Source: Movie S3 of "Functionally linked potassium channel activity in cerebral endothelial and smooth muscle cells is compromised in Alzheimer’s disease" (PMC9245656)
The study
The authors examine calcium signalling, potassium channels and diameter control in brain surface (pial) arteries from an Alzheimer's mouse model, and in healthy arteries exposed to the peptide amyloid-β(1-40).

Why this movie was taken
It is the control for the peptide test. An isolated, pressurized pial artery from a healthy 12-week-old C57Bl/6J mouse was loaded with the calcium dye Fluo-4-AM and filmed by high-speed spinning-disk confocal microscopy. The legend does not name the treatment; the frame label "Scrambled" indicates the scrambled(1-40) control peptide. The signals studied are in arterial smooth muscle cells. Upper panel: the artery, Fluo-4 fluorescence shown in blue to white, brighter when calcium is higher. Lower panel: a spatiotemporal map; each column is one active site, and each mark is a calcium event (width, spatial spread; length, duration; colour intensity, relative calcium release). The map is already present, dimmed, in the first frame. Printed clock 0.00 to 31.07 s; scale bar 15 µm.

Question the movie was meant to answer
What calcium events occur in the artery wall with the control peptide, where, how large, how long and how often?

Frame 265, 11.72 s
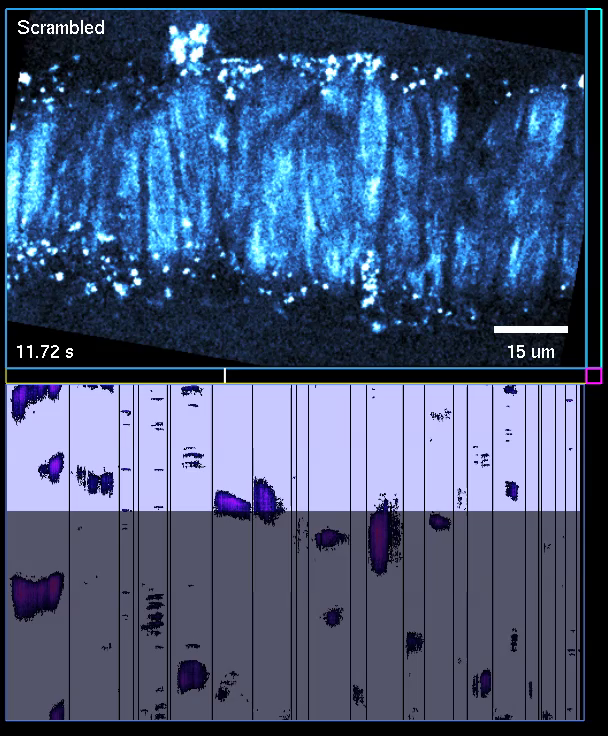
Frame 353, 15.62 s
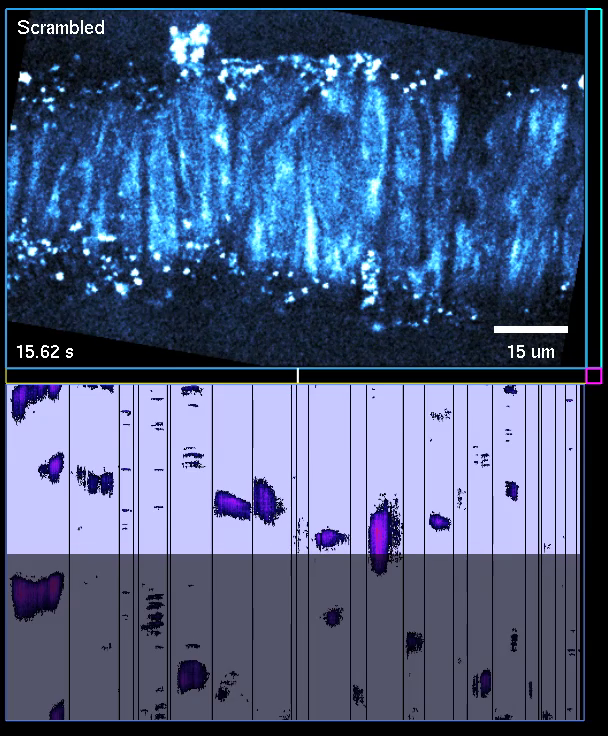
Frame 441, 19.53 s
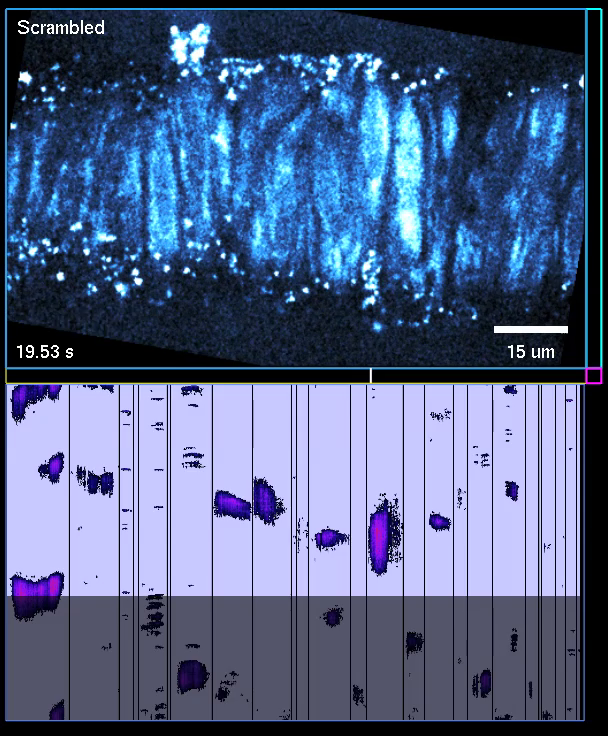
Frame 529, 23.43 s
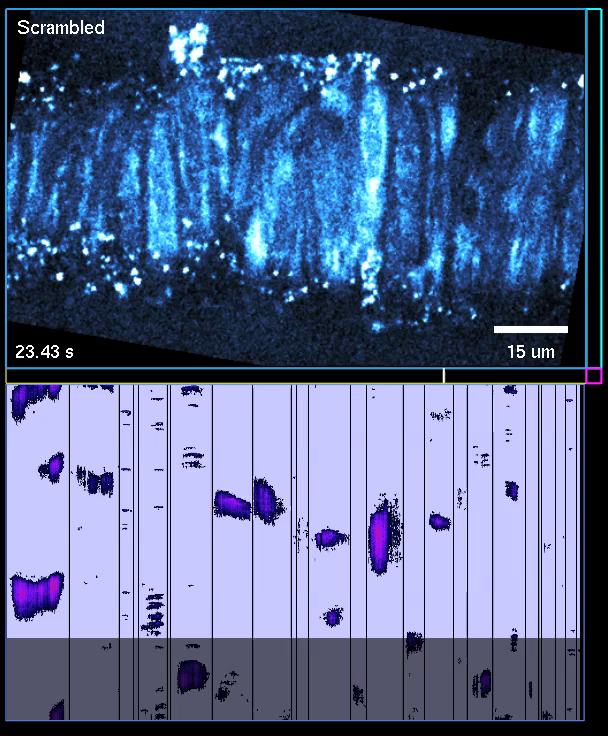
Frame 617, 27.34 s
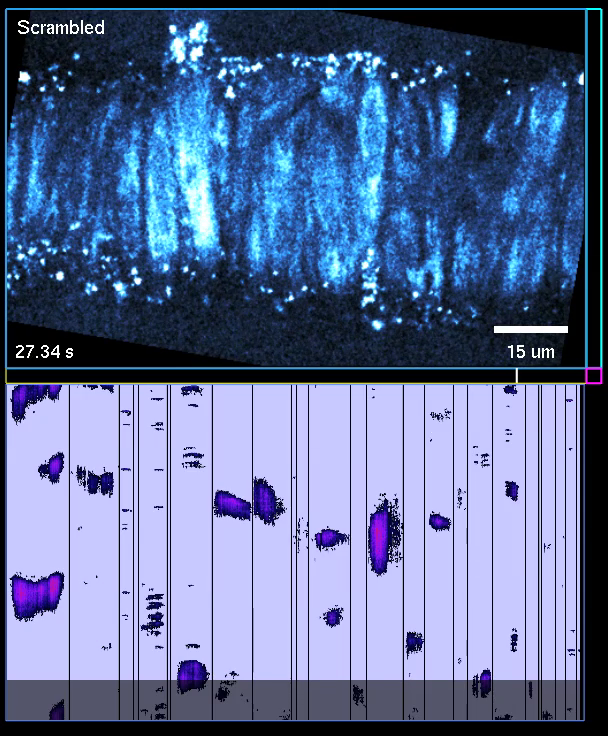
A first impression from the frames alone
A whole-cell calcium rise starts at both visible ends and fills the middle last. Seen: the upper end leads, the lower end follows by about 0.3 s and the middle rises near 18.3 s. The first map column shows a matching saddle shape, extended at the ends and strongest at the upper-end side. Inference: two initiation zones with meeting wavefronts. A single wave at the 12-15 µm/s measured elsewhere would need about 2 s to cross 30 µm, so a 0.3 s lag is too short for relay from the upper end. The ends may be linked by a fast electrical or external trigger, or may fire together by chance.

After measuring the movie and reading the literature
Calcium rise starts at both visible cell ends
In one event of one apparent muscle cell in a mouse brain artery, the main calcium rise began almost together at the two visible ends and reached the middle about 0.7 seconds later, while two other waves in the same cell started at one end only and faded midway.

One thing must be said first: the key test, whether the structure is a single cell, cannot be run on this movie. It needs depth imaging or a membrane marker.

The observation itself holds. Along 33 µm, the main calcium rise reaches half-height at the upper end at 17.3-17.6 s, at the lower end at 17.7 s and about midway at 18.35 s. The order is the same in every colour channel, so display scaling did not make it. From each end the delay grows steadily inward, at about 17-18 µm/s by the movie clock. One visible front could not have joined the ends, which differ by only 0.1-0.4 s. The movie clock and the Methods disagree on frame interval, so order is firmer than speed.

The pattern is not this cell's rule. It occurs in 1 of 3 filmed onsets. At about 6.5 s and 29.5 s a wave starts at the upper end only and fades near the middle.

Several measurements weaken the interpretation. A small rise at 17.0-17.3 s appears in the lower half and middle but not at y120-170, so the middle is last only in the main upstroke. This foot and the fading one-ended waves both change near y170, as two overlapping cells would give. Against two cells are the continuous outline, the gradual fade over about 12 µm and the smooth decay gradient. I give one cell about 0.55 and two cells 0.33.

The cause is untested. Chance would align the ends about one time in ten by a rough estimate. No other full-size rise accompanies the event, but four weak patches brighten elsewhere, so a shared trigger is neither supported nor excluded.

The same V occurs in one of three events of a cell in the old wild-type movie. The other two events there cross the cell one way, so firing at both ends is not needed for a whole-cell rise. Only 3 of 82 larger map marks were scored V-shaped, and one of those could not be traced.

The paper plots the event in Fig. 5A and apparently again, rotated, in SI Fig. S3C, without comment on its origin in the passages read. The nearest paper opened, PMC3567057, describes several waves arising and colliding, and waves stopping at the nucleus, as store depletion under endothelin. What remains is a modest single example of known behaviour in a pressurized brain artery.

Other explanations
1. Two overlapping or end-to-end cells, each with its own wave: about 0.33. For: the 7 s and 30 s waves fade at y150-190; the foot begins near y170 and fills the lower part; factorization separates upper and lower components; resting image dimmer at y180-210. Against: the evidence listed above.
2. A wave entering from outside the focal plane at both sides: about 0.06. Untestable here.
3. A fast electrical or external trigger at both ends: about 0.04 as a separate claim. A field scan found no other full-size rise between 16.6 and 18.7 s, but four weak patches (peak 29-34 grey against 131 in the cell; x27-45 and x153-234) did brighten, and the adjacent bright cell rose only after about 18.4 s. The weak patches could be focus, motion or real; they neither prove nor exclude a trigger.
4. Noise, drift or display scaling: about 0.02 (main rise 73-117 grey units in y98-248; robust in every colour channel).

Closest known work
PMC3567057 (opened at matching passages): in endothelin-treated vascular smooth muscle cells several SR calcium-depletion waves can develop independently and collide (its Fig. 12), and a wave can be arrested at the nuclear envelope (its Fig. 11). Same: several origins and meeting waves. Different: store signal, agonist, 10 s sampling. It also cites Iino 1994 for waves travelling in both directions in intact rat tail artery (original not opened). What is left as new: one instance of a cytosolic two-ended wave in a pressurized mouse pial artery without added agonist, beside one-ended waves in the same apparent cell. PMC10663617 (passage read): artery waves described as end-to-end; nothing on two-ended starts in that passage. PMC3967686 (searched): no match.

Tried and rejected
Single visible front (rejected). Display scaling and saturation (rejected). Image shift (sub-pixel). Cell-wide trigger step: a foot exists but skips y120-170, and y170-230 shows none before the 7 s or 30 s events. Oblique seam between two cells: no clear tilt. Method check: the same measurement finds a middle-out event (S1, x~310) and one-way events (S1, x~150 and two of three at x~500). S4 map candidate: not traceable.

